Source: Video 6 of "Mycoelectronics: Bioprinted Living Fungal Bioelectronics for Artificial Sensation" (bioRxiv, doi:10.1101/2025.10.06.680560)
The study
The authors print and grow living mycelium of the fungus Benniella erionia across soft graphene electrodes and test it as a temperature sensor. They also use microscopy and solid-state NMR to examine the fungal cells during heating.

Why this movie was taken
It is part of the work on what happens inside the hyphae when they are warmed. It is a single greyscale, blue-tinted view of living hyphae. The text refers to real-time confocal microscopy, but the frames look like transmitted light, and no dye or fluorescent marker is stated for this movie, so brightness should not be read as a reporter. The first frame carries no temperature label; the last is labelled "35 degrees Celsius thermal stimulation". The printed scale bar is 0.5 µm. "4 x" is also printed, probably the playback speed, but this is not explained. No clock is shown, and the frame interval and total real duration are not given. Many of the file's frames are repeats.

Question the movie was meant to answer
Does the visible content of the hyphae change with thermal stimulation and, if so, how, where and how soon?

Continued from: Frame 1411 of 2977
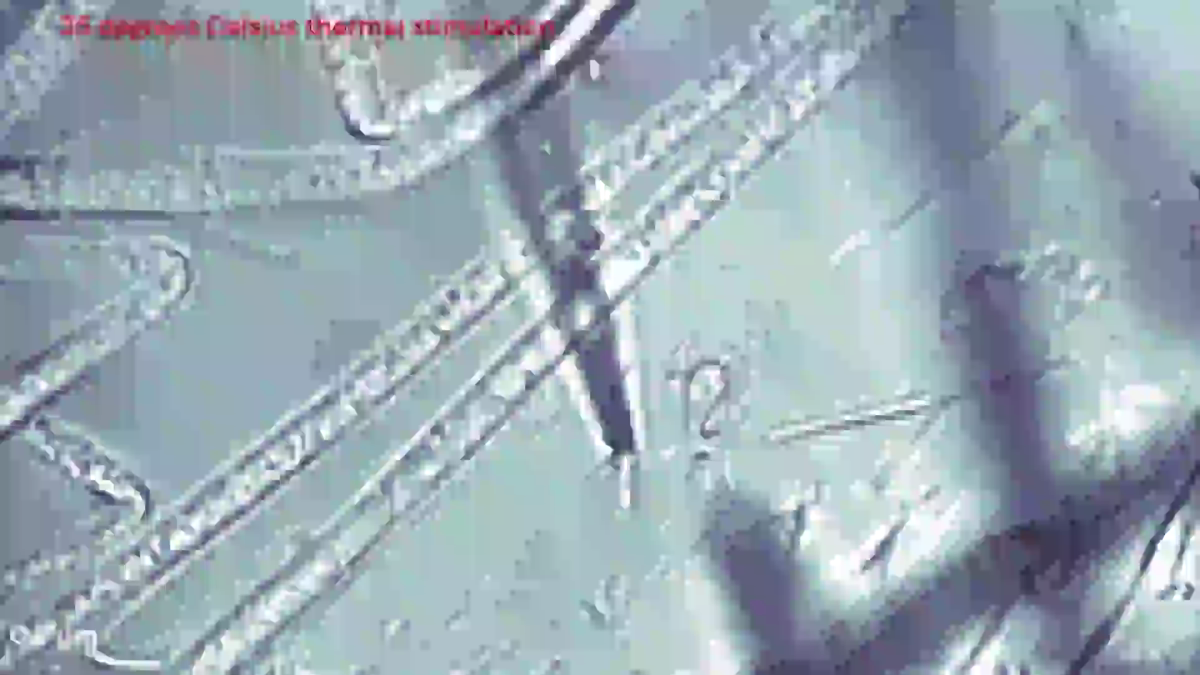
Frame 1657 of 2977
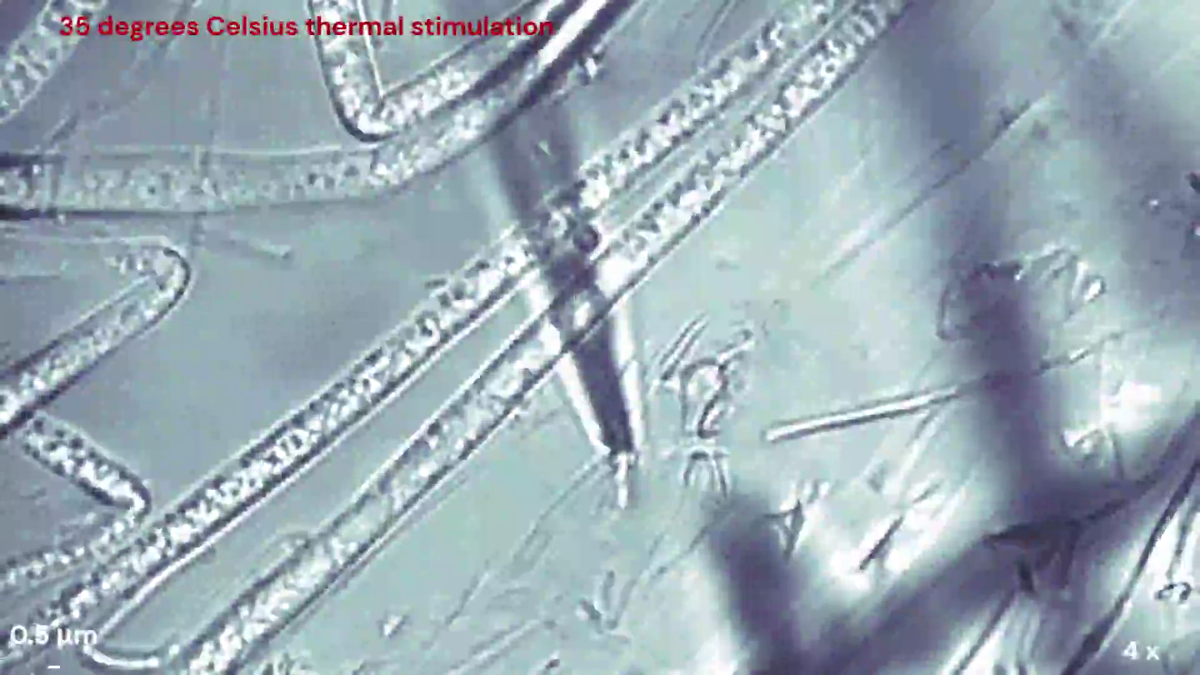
The contents of the first parallel hypha keep speeding up under 35 °C stimulation. Granules that stay in order slide together toward the shadowed crossing, by about a fifth of a hyphal width in this interval, more than twice the pre-heating pace, while the medium and the gently curved hypha's granules do not join in. Granules beyond the crossing move the same way but more slowly. Unequal speeds along one tube mean the contents are moving within the wall, not that the hypha is being dragged lengthwise. A pressure difference along an open tube would explain it, but what sets up that difference is not visible.

In the second hypha, the curved edge of the vacuole-like body persists through most of the interval and is hard to trace in the last view, with granules more evenly spread. The vacuole may have changed shape or been covered, but granules in the gently curved hypha and a rod in the medium also lose contrast, so a focus drift could hide the edge. No fusion with a neighbouring body is seen.

The first hypha does not visibly change width, so there is no gross loss of turgor.

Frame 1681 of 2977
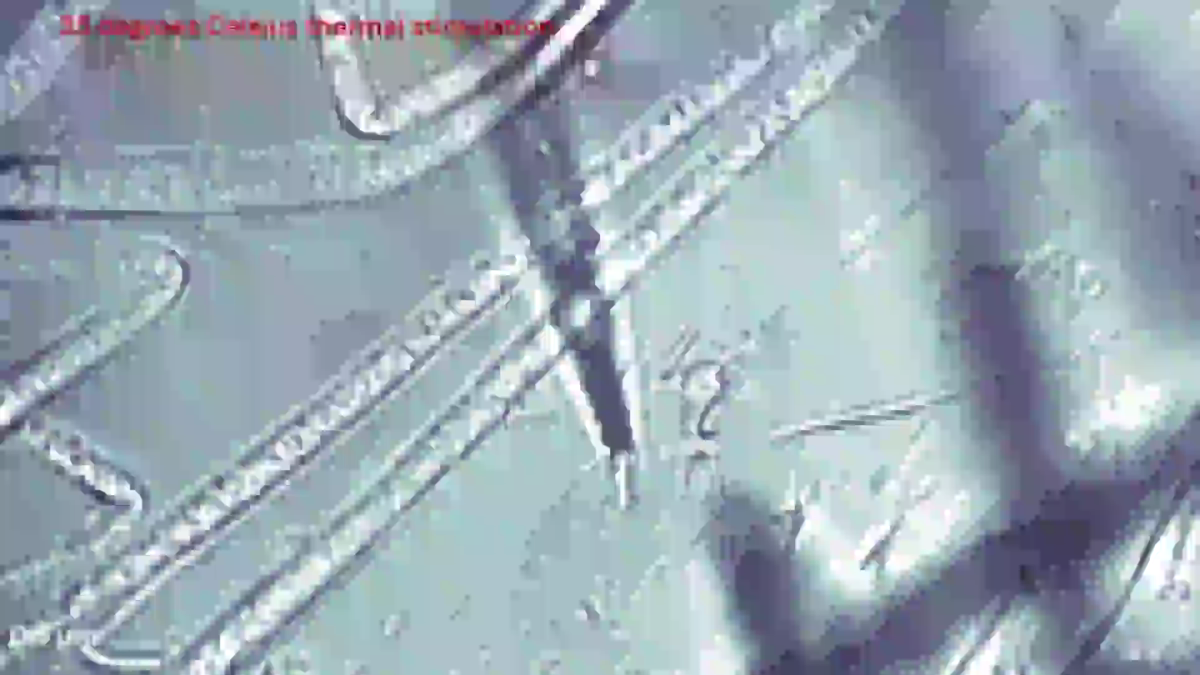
The hyphae show no new resolvable response to the 35 °C stimulation over this short interval. Until the last view, the dark granules of the gently curved hypha and those at the hairpin bend keep nearly the same arrangement, so their organelles remain confined, with no sign of rapid streaming. The more even granule spread in the second parallel hypha also lasts through these sharp views. That makes a single-frame artefact less likely, but the views are close together and may include repeats, so local redistribution around the vacuole-like body remains only possible.

The final loss of granules garbles the label and medium too, so it is image degradation, not lysis or droplet fusion. The wall segments still visible keep their course, giving no sign of collapse, but whether the rearrangement persists cannot be judged until detail returns.

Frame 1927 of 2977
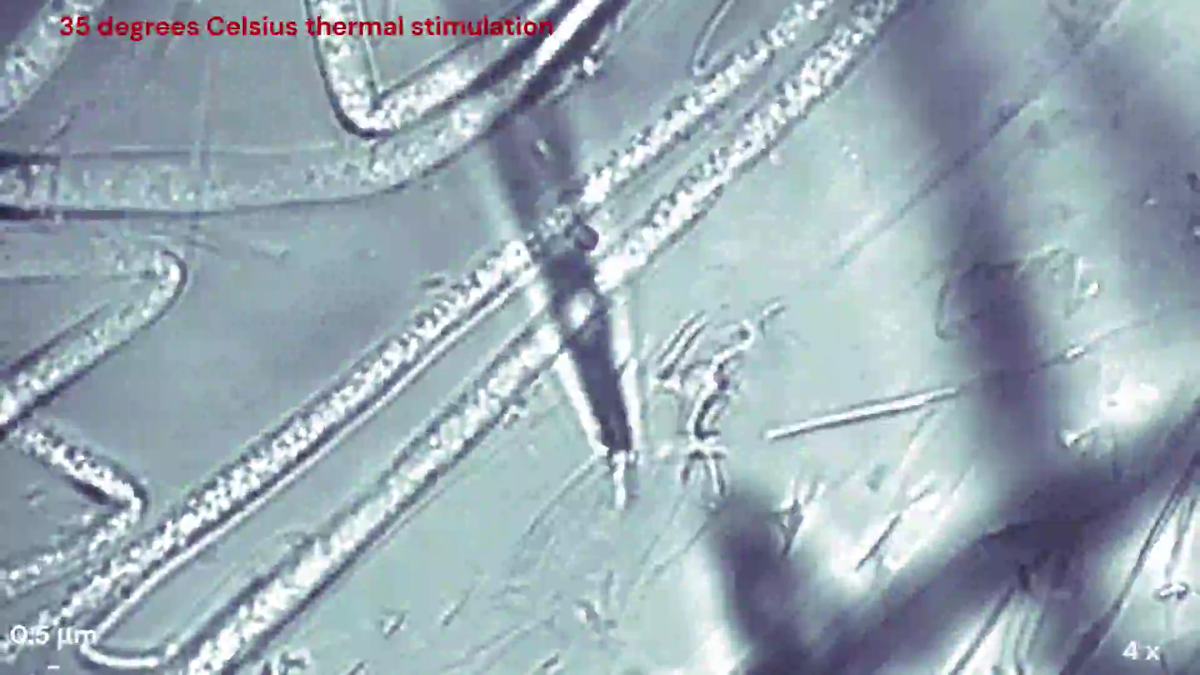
The contents of the first parallel hypha now slide clearly along the tube under 35 °C stimulation. Once detail returns, its granules can be followed moving in step toward the shadowed crossing, by about a third of a hyphal width, roughly four times the pre-heating pace. Debris beside the wall stays with the medium, so this is internal transport. The coherent motion fits bulk flow carrying packed organelles; in oomycete hyphae, organelles such as nuclei can be dragged passively with moving cytoplasm (PMC6775453). Whether heat, water loss or another pressure change drives it here is unknown.

In the second hypha, bright granular content runs almost continuously along the stretch where the large vacuole-like body had stood out, and its outline is no longer traceable. Local redistribution or a change in the vacuole is possible, but fine detail in the gently curved hypha and the rod in the medium is fading too, so focus drift could account for it. No net slide is resolved in that stretch.

The first hypha keeps its width, without visible swelling or collapse. The granules' return after each loss is image recovery, but their displacement is not.

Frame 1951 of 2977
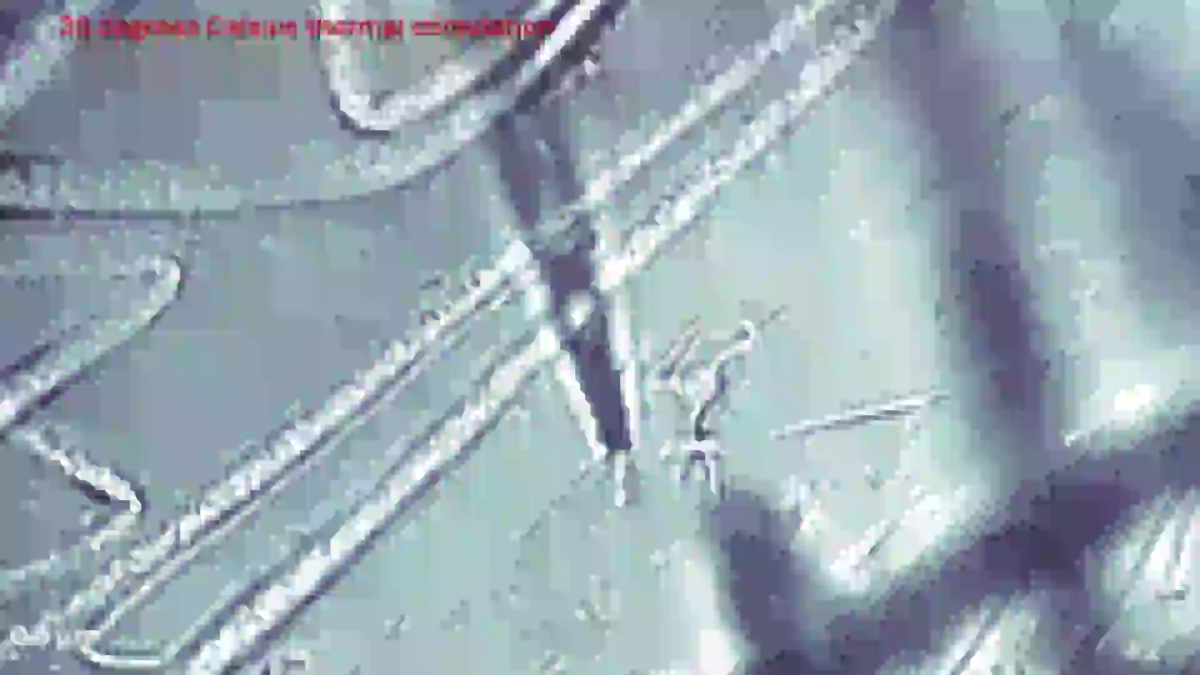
The hyphae show no new resolvable response to the 35 °C stimulation over this short interval. In the gently curved hypha the granules look slightly different at first, mostly because they become sharper, and then keep the same pattern until the last view; the dark body at the hairpin bend also stays in place. This fits organelles confined by crowding or tethers, although some of these near-identical views may be repeats, so the stillness is weak evidence that transport has slowed or stopped.

In the second parallel hypha, granules still run along the stretch where the vacuole-like body had stood out, so the altered packing persists through the sharp views, with its cause still open. The final loss of granules garbles the label as well, making it image degradation rather than lysis or droplet fusion. The walls that remain traceable keep their course, with no sign of collapse.

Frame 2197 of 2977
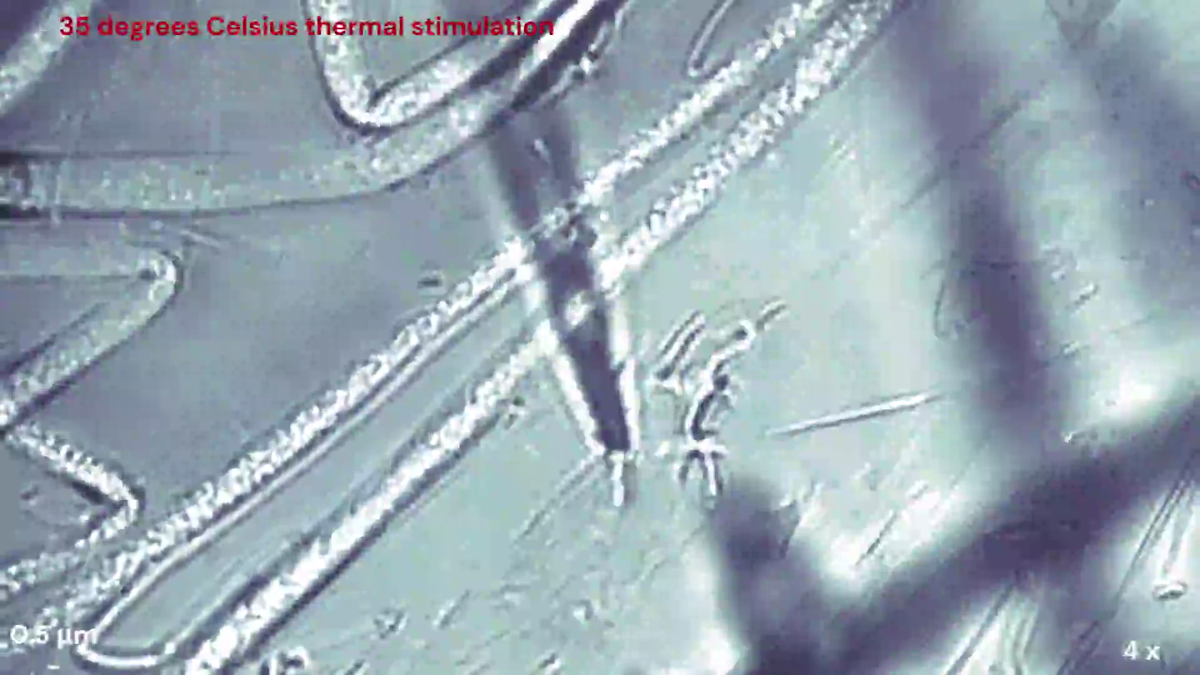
The contents of the first parallel hypha now move faster than in any earlier interval of the 35 °C stimulation. Before the shadowed crossing, granules slide together toward it by about half a hyphal width, some six times the pre-heating pace, and neighbouring granules can be followed in step. Beyond the crossing they move the same way at a fraction of that speed. More material therefore appears to approach the crossing than to leave it. Packing may be tightening or clear fluid may be squeezed aside, but the shadow hides that segment. Slow bulk flow explains such coordinated motion better than jostling.

The flow is not general. In the second hypha, coarse bright content near one end and a finer stretch beyond show no clear net slide, and the large vacuole-like body does not reappear. In the gently curved hypha no slide is resolved, although its granules are growing too faint to follow well.

The fading of fine granules coincides with lost contrast in a rod lying in the medium, while debris loops elsewhere gain contrast, so the focal plane is probably shifting. This can blur granules but not carry one hypha's contents along its axis. Heat is not shown to be the cause.

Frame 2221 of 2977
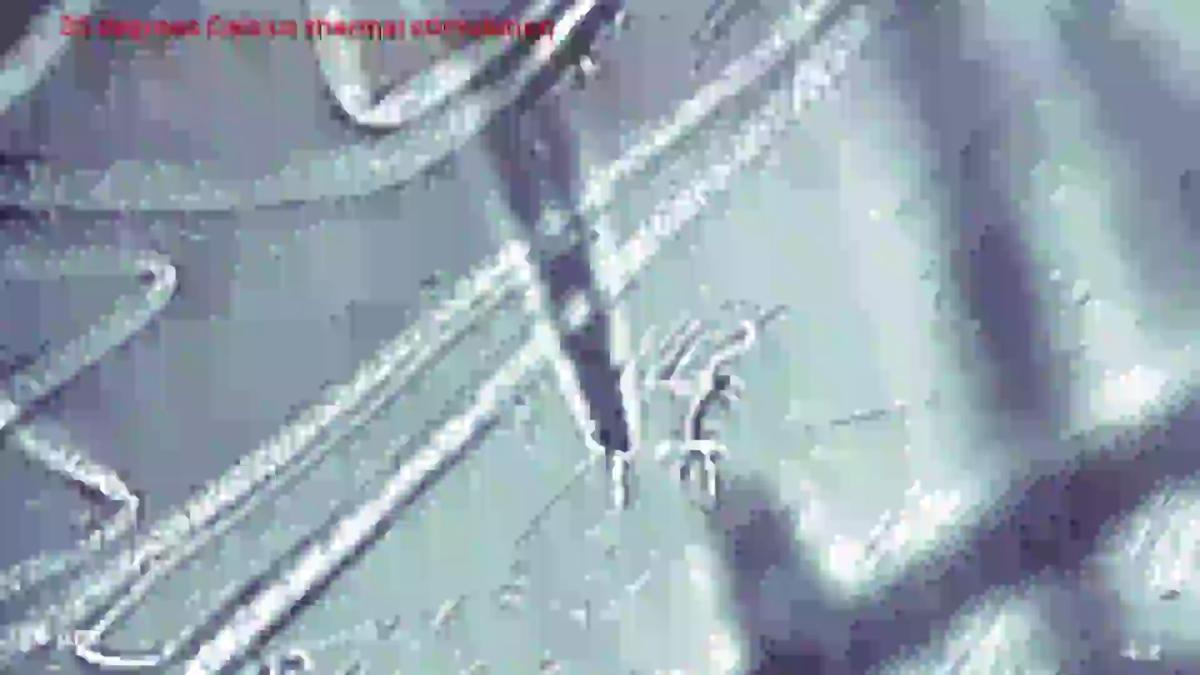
The contents of the first parallel hypha continue to slide slightly toward the shadowed crossing under 35 °C stimulation, but this interval is too short to judge their pace. No other new response is resolved. In the gently curved hypha, the granules sharpen slightly at first and then hold the same pattern until the last view. Some of these views may be repeats, and the granules are faint, so that stillness cannot show that transport there has slowed. The second parallel hypha keeps its coarse granules and finer stretch through the sharp views, leaving the cause of its altered packing open.

The dark spot now visible at the hairpin bend lies at the inner crook, where the walls converge, so it may be wall material or refraction there and not an organelle. Its fixed position is weak evidence that organelles are confined.

The final loss of granules also garbles the label and breaks up the medium, so it is image degradation rather than lysis or droplet fusion. The traceable walls keep their course, with no sign of collapse.

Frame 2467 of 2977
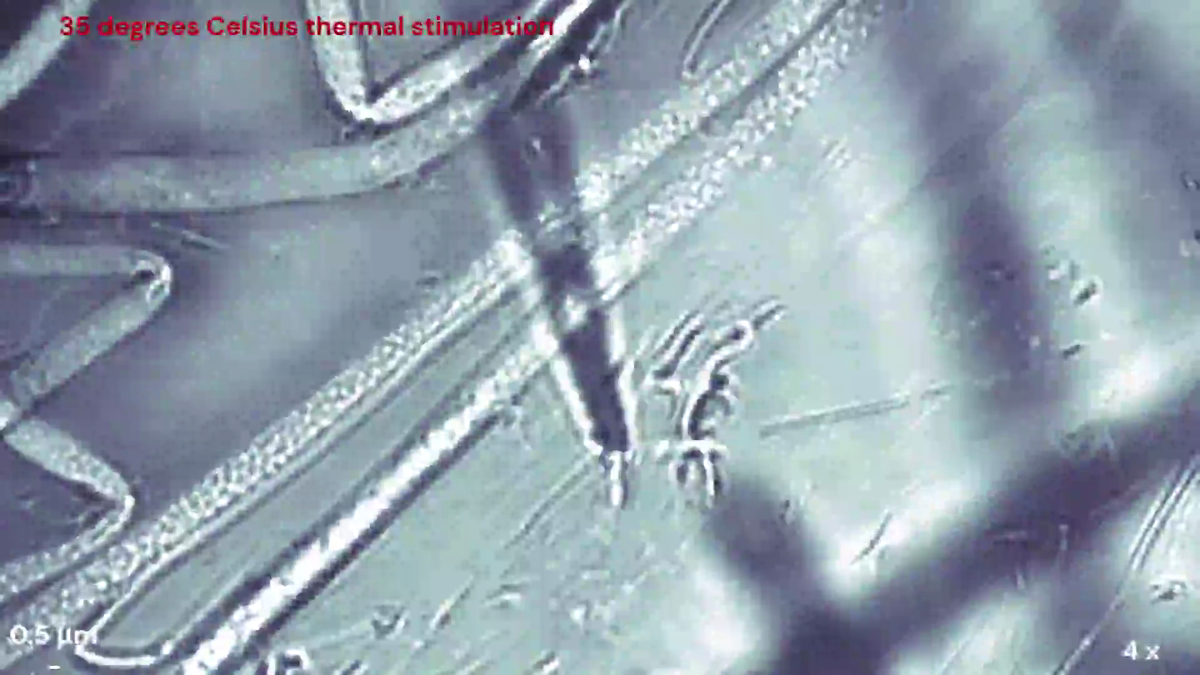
The contents of the two parallel hyphae are now both moving under 35 °C stimulation, and in opposite directions. In the first hypha, granules go on sliding toward the shadowed crossing by at least a third of a hyphal width, then slow markedly by the end. In the far stretch of the second hypha, the granules begin, in the later part of this interval, to slide back toward the same crossing. Two neighbouring tubes moving oppositely cannot be explained by drift of the stage or a change of focus. Slow pressure-driven flow toward the crossing would fit, perhaps toward a region losing water or volume, but the shadow hides what happens there.

The nearer, brighter part of the second hypha shows no net slide, and its vacuole-like body does not reappear. Granules in the hairpin and gently curved hyphae are almost lost to view. Because the rod in the medium also nearly disappears while other debris stays sharp, a shift of focal plane is a likely cause of that fading.

The walls remain continuous, without visible collapse. If these hyphae sense warming electrically, ion fluxes across their membranes could change without moving organelles, and this unlabelled view would miss that.

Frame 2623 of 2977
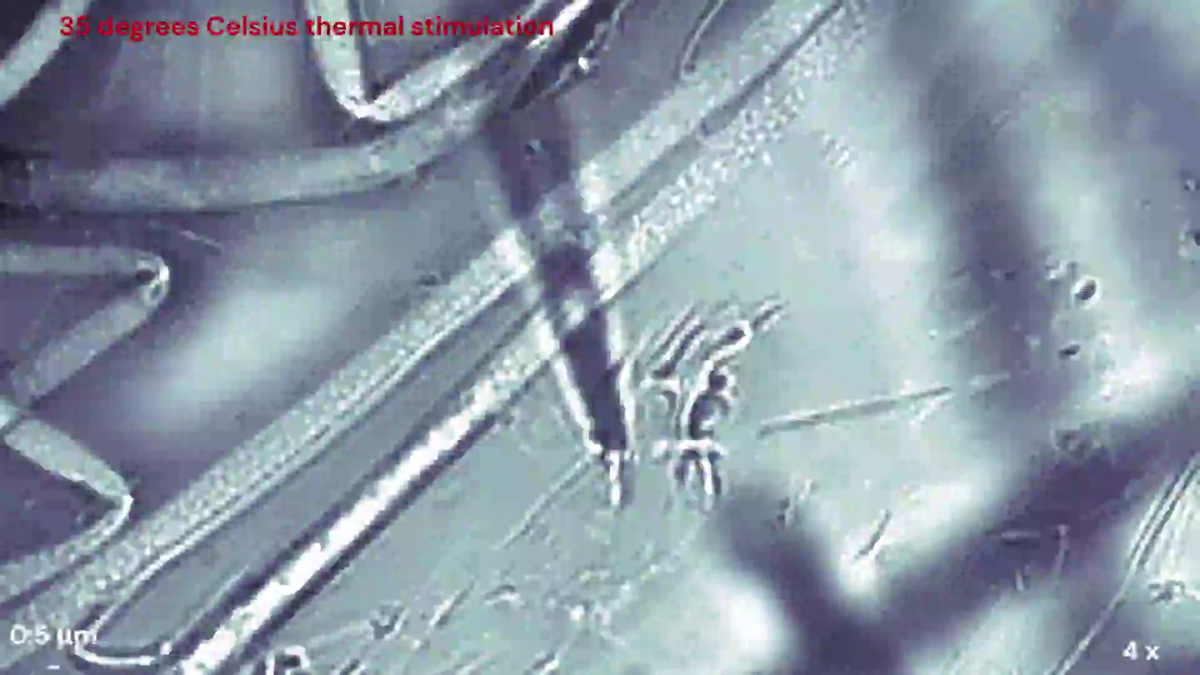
The contents of the second parallel hypha now slide fastest. In its far stretch, coarse granules move together toward the shadowed crossing by roughly a third of a hyphal width, while the first hypha's contents, now faint, show no measurable movement. The flow has thus faded in one hypha as it grew in its neighbour, so the driving pressure is probably set within each tube, or by local water loss around it, and is not one common current.

Outside the cells, a diffuse bright patch builds gradually in the medium between the hairpin bend and the first parallel hypha, while the bordering walls stay continuous. No breach or spreading plume connects it to a hypha, so leaked cytoplasm is unlikely. The space inside the hairpin darkens instead. A thinning or drying liquid film curving against the hyphae could do this, and would also draw water from the cells; that remains a guess, and a focus drift is superimposed.

The first hypha's granules stay faint even with the label sharp again. Defocus or altered refraction around the tube explains this more simply than droplets disappearing, and it also means the loss of the vacuole-like body's outline should not be counted as a heat response.

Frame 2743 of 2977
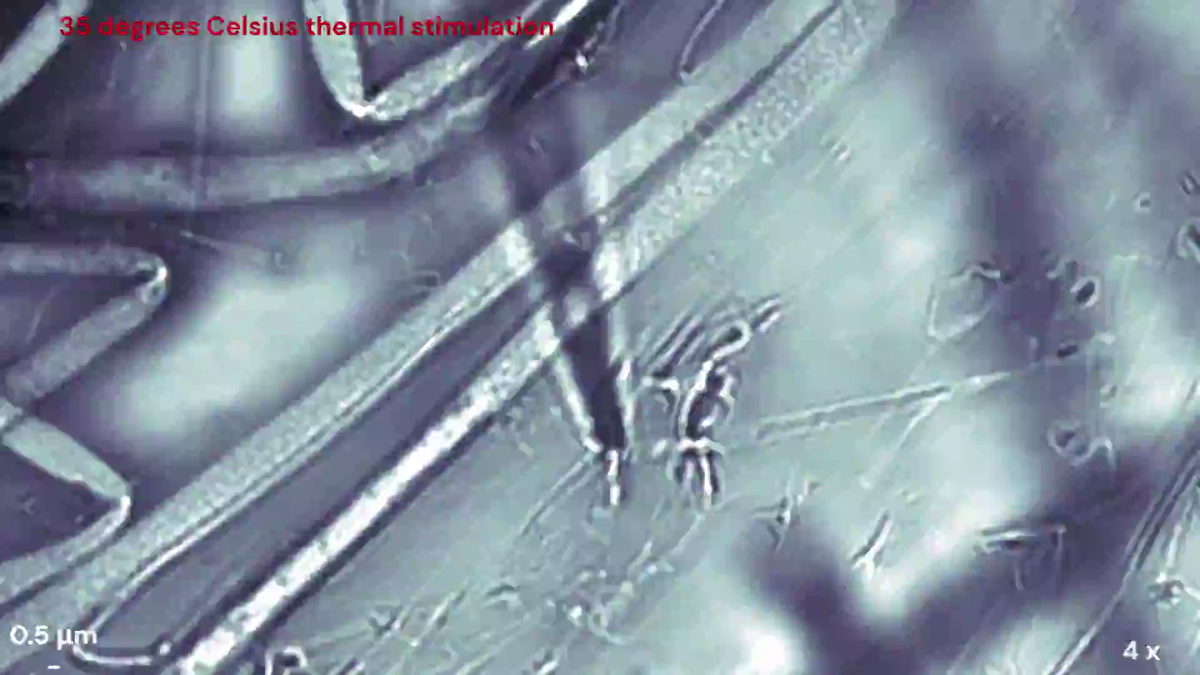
The contents of the second parallel hypha continue to slide toward the shadowed crossing under 35 °C stimulation, more slowly toward the end. In its far stretch the granule pattern can be matched between views as it moves together, by about a fifth of a hyphal width, while it also becomes finer and fainter. Lipid droplets or vacuoles could have dispersed or divided, but none is seen doing so, and defocus or altered refraction would soften the texture in the same way.

The first hypha is now nearly smooth, and the sudden gain in detail at the end, which sharpens loops and filaments in the medium, does not bring its granules back. Poor image detail alone therefore does not explain their loss: the focal plane has probably left them, or the optics around the tube, or its contents, have changed. The newly visible loops appear too abruptly for hyphal growth and are probably empty hyphae or residue.

The bright patch beside the hairpin bend enlarges without a visible breach in the bordering walls, so leakage remains unlikely, and another gap beyond the gently curved hypha begins to brighten. The hyphae stay continuous, without visible collapse.

